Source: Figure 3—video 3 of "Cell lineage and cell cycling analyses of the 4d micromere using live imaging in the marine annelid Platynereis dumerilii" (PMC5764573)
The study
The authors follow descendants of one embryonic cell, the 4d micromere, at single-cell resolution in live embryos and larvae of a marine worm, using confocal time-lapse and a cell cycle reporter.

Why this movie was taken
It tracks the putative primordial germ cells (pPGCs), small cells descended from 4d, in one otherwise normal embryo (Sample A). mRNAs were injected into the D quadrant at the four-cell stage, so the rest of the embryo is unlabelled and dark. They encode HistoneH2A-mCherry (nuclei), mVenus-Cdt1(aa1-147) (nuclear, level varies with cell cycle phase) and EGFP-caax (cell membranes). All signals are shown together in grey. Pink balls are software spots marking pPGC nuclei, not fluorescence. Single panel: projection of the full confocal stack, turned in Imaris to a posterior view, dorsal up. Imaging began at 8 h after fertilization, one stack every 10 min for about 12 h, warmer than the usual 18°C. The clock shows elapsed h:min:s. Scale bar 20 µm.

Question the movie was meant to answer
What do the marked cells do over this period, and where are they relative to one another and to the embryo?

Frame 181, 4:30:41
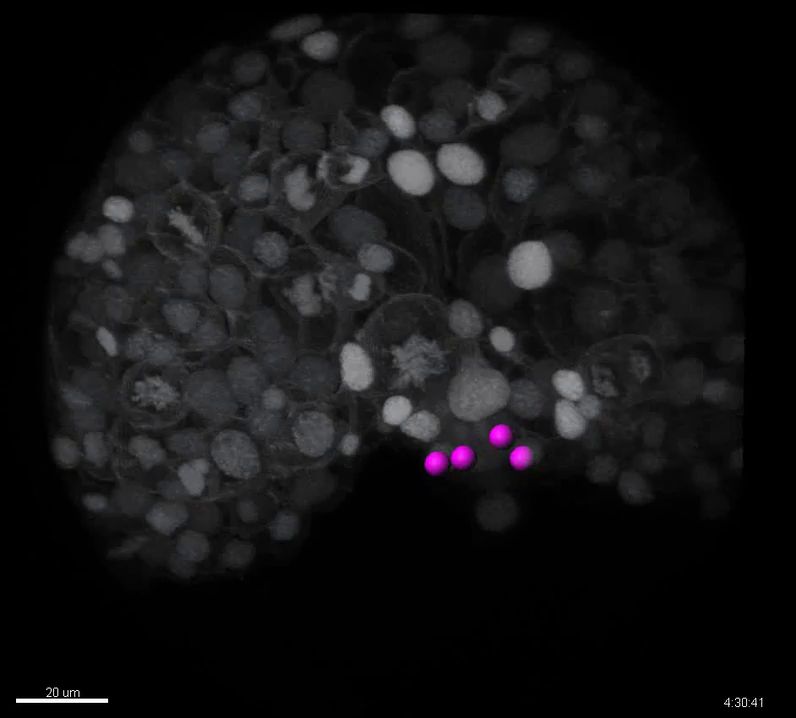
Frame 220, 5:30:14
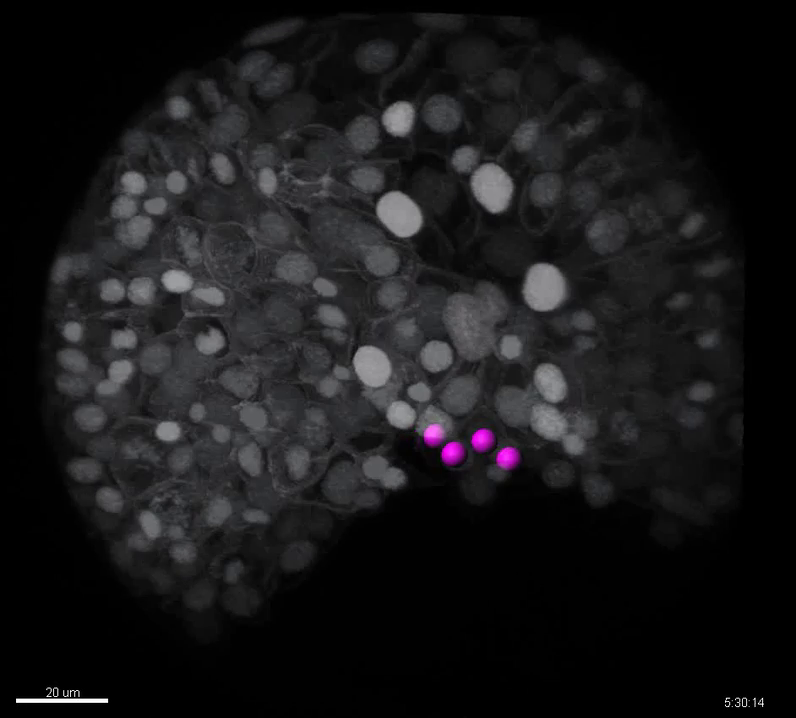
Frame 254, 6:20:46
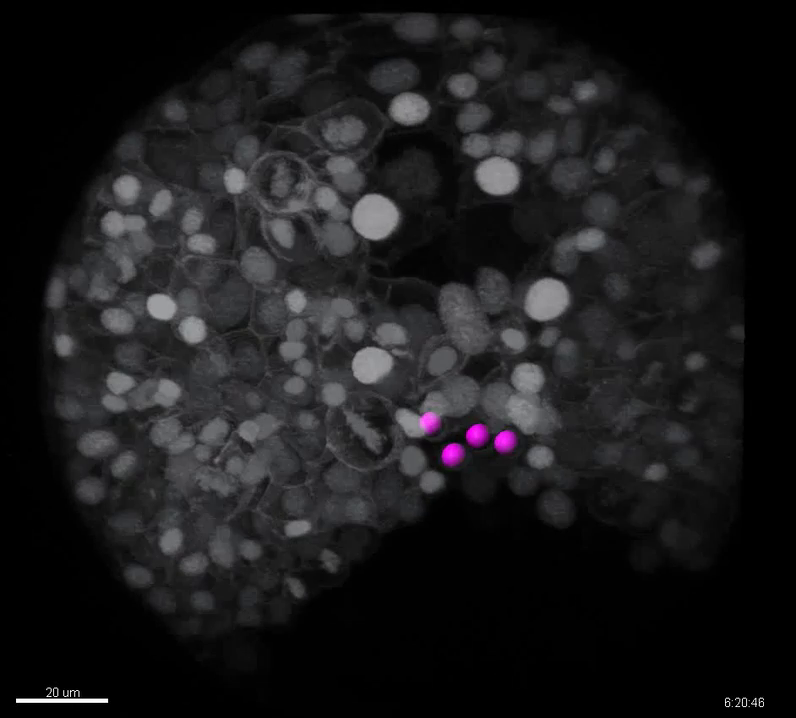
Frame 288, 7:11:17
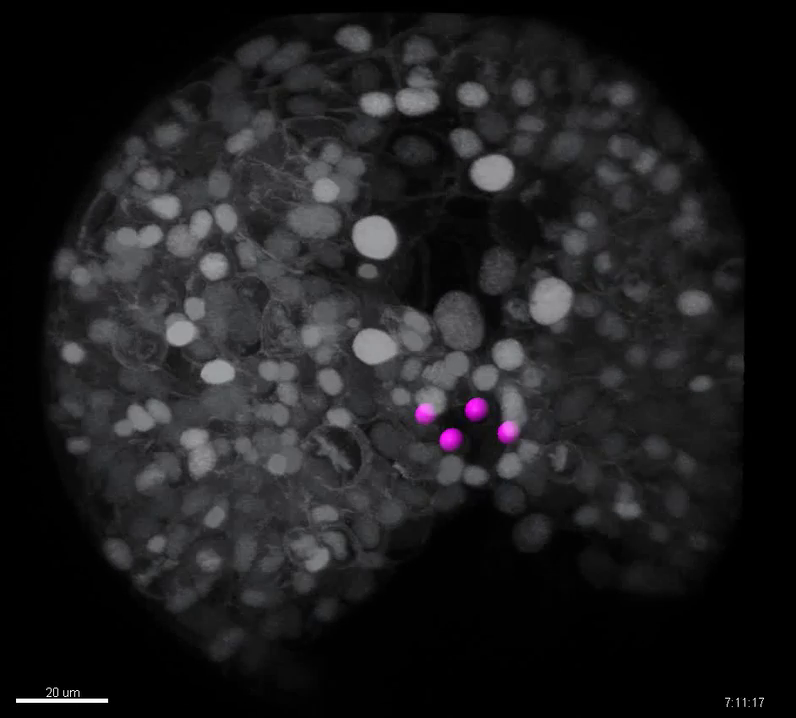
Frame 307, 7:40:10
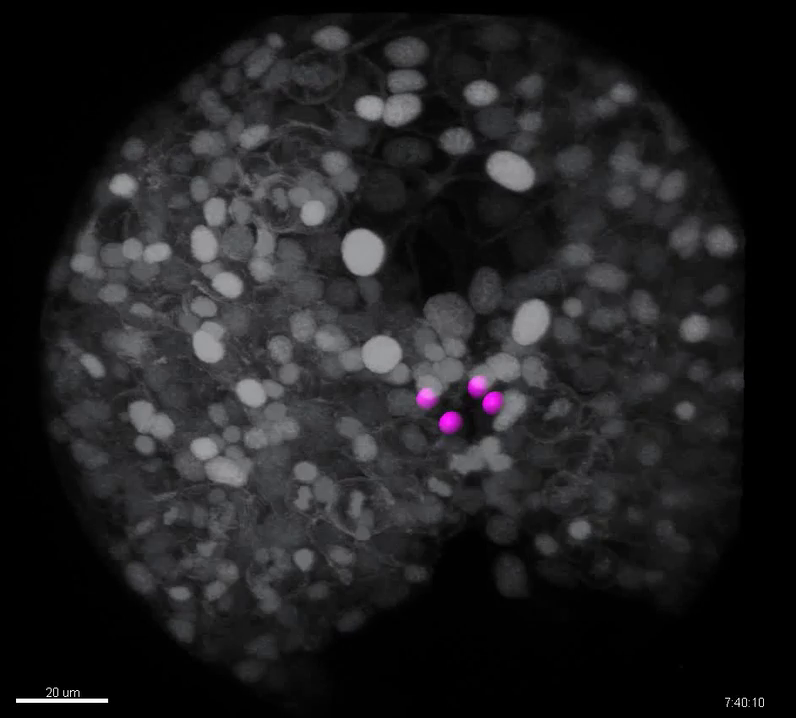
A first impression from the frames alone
PPGCs reverse from ventral to dorsal movement and uncouple from the advancing flank sheet as they sink. Seen: after moving ventrally with the tissue until about 4:30, the cluster drifts dorsally for hours while bright flank nuclei and the ventral margin keep moving ventrally. A lateral view used in the notes shows the cells going deeper over the same time. Inference: the reversal may mark a switch from riding on a surface sheet to internalization. The cells could be squeezed in by closing ectoderm, pulled by deeper cells, or crawling.

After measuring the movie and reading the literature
Germ cell precursors double back while sinking inward
In one worm embryo, all four likely germ cell precursors first move downward with the spreading tissue, then over about five hours sink inward and double back upward while the flanks keep spreading downward; the source paper already draws this hooked path.

What cannot be tested comes first. There is one scorable embryo, no raw 3D registration and no perturbation. Samples B and C carry no germ cell marks in their movies and are saturated. Cause is therefore open.

Within this embryo the finding holds for 4 of 4 putative germ cells: their heights before and after do not overlap. They travel ventrally for nearly four hours, stay almost level, then from about 5.7 hours rise 21 µm in posterior view and 24 µm in lateral view. They also deepen by about 20 µm, roughly 16 µm of it by their own inward shift. The half-times are 7.7 and 7.5 h. Turning back and sinking are thus concurrent, and on a round embryo may be one inward path seen from two sides.

Flank nuclei go the other way: summed averages of 65 and 95 px ventrally, against 109 px dorsally for the germ cells. Simple drift cannot produce this.

Are neighbours carried along? Partly. The left growth-zone founder 8ML and its descendants, traced by the authors, also end more dorsal and deeper. The most ventral detected descendant lies about 9-12 µm (posterior view) or 6-8 µm (lateral view) above the founder. But three measurements limit this. The 8ML centroid rises only 12-16 µm. Step-by-step correlation with the germ cells is weak, 0.15 and 0.32. Unmarked nuclei nearby move dorsally by only 33 px in posterior view and ventrally by 36 px in lateral view, though that zone mixes in the flanks and contains few nuclei. Collective internalization with local rearrangement fits best, without proof that the group moves as a unit.

The germ cell centroid overtakes the 8ML centroid by about 10 µm, but individual positions overlap at the end and 8ML divides meanwhile. This is a lead only.

The source paper already states surface travel followed by internalization, and draws a path arrow that turns inward and back up in Figure 3. Its close-ups show the same nuclei at the margin early and between tissue masses late. Figures 4 to 6 and supplements place 8ML beside the germ cells. An earlier fixed-tissue study gives matching start and end positions. What remains new is the measurement, the opposed flank movement and the partial sharing of the path with 8ML. It is a sound but largely reported piece of ordinary gastrulation.

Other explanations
1. Whole-embryo drift, rotation or tracking error: about 5%. Against: opposed zones in the same frames, two views agree, and raw close-ups show the arrowed nuclei between tissue masses by 8-11 h. Limits: spots are manual; no 3D registration.

2. Inward movement of the pPGCs on a curved wall, with neighbours only loosely involved: about 15%. For: weak step correlation and the lateral neighbour zone. Against: 8ML cells also reverse and deepen.

3. pPGC-specific active crawling: about 15%. For: pPGCs travel about 10 µm further dorsally than the 8ML centroid. Against: 8ML partly shares the path. Protrusions cannot be judged here.

Pushing by ectoderm or pulling by deeper tissue are causes within the best account; timing alone cannot separate them.

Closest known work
PMC5764573 (opened): same embryo. Same: surface travel, internalization, hooked arrow, pPGC-8ML contact. Left over: numbers, opposed flank flow, and partial sharing of the path with 8ML.

PMC3348064 (opened, passages read): EdU-labelled PGCs at the blastopore rim at 10 hpf, postero-ventral at the base of the mesodermal bands at 24 hpf, and a cluster anterior to the growth zone later. Same start and end positions in fixed samples; no continuous path.

Not opened, search hits only: PMC3724503, PMC2949861, PMC3583717. Germ cell hitchhiking in C. elegans is recalled, not found by search, so only a lead.

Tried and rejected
Long automatic nuclear tracks mostly broke, so zone averages were used. Scripts in checks failed. Optical flow mixes depths and was used only as support for the flanks. Surface nuclei over the cluster in lateral view gave about zero net movement, but from a median of 3 nuclei, so unresolved. Merged or hidden spots meant fewer than 4 pPGCs or 5 8ML cells were detected in many late frames of the lineage movies. My earlier wording that pPGCs end clearly dorsal of 8ML was narrowed after a check.

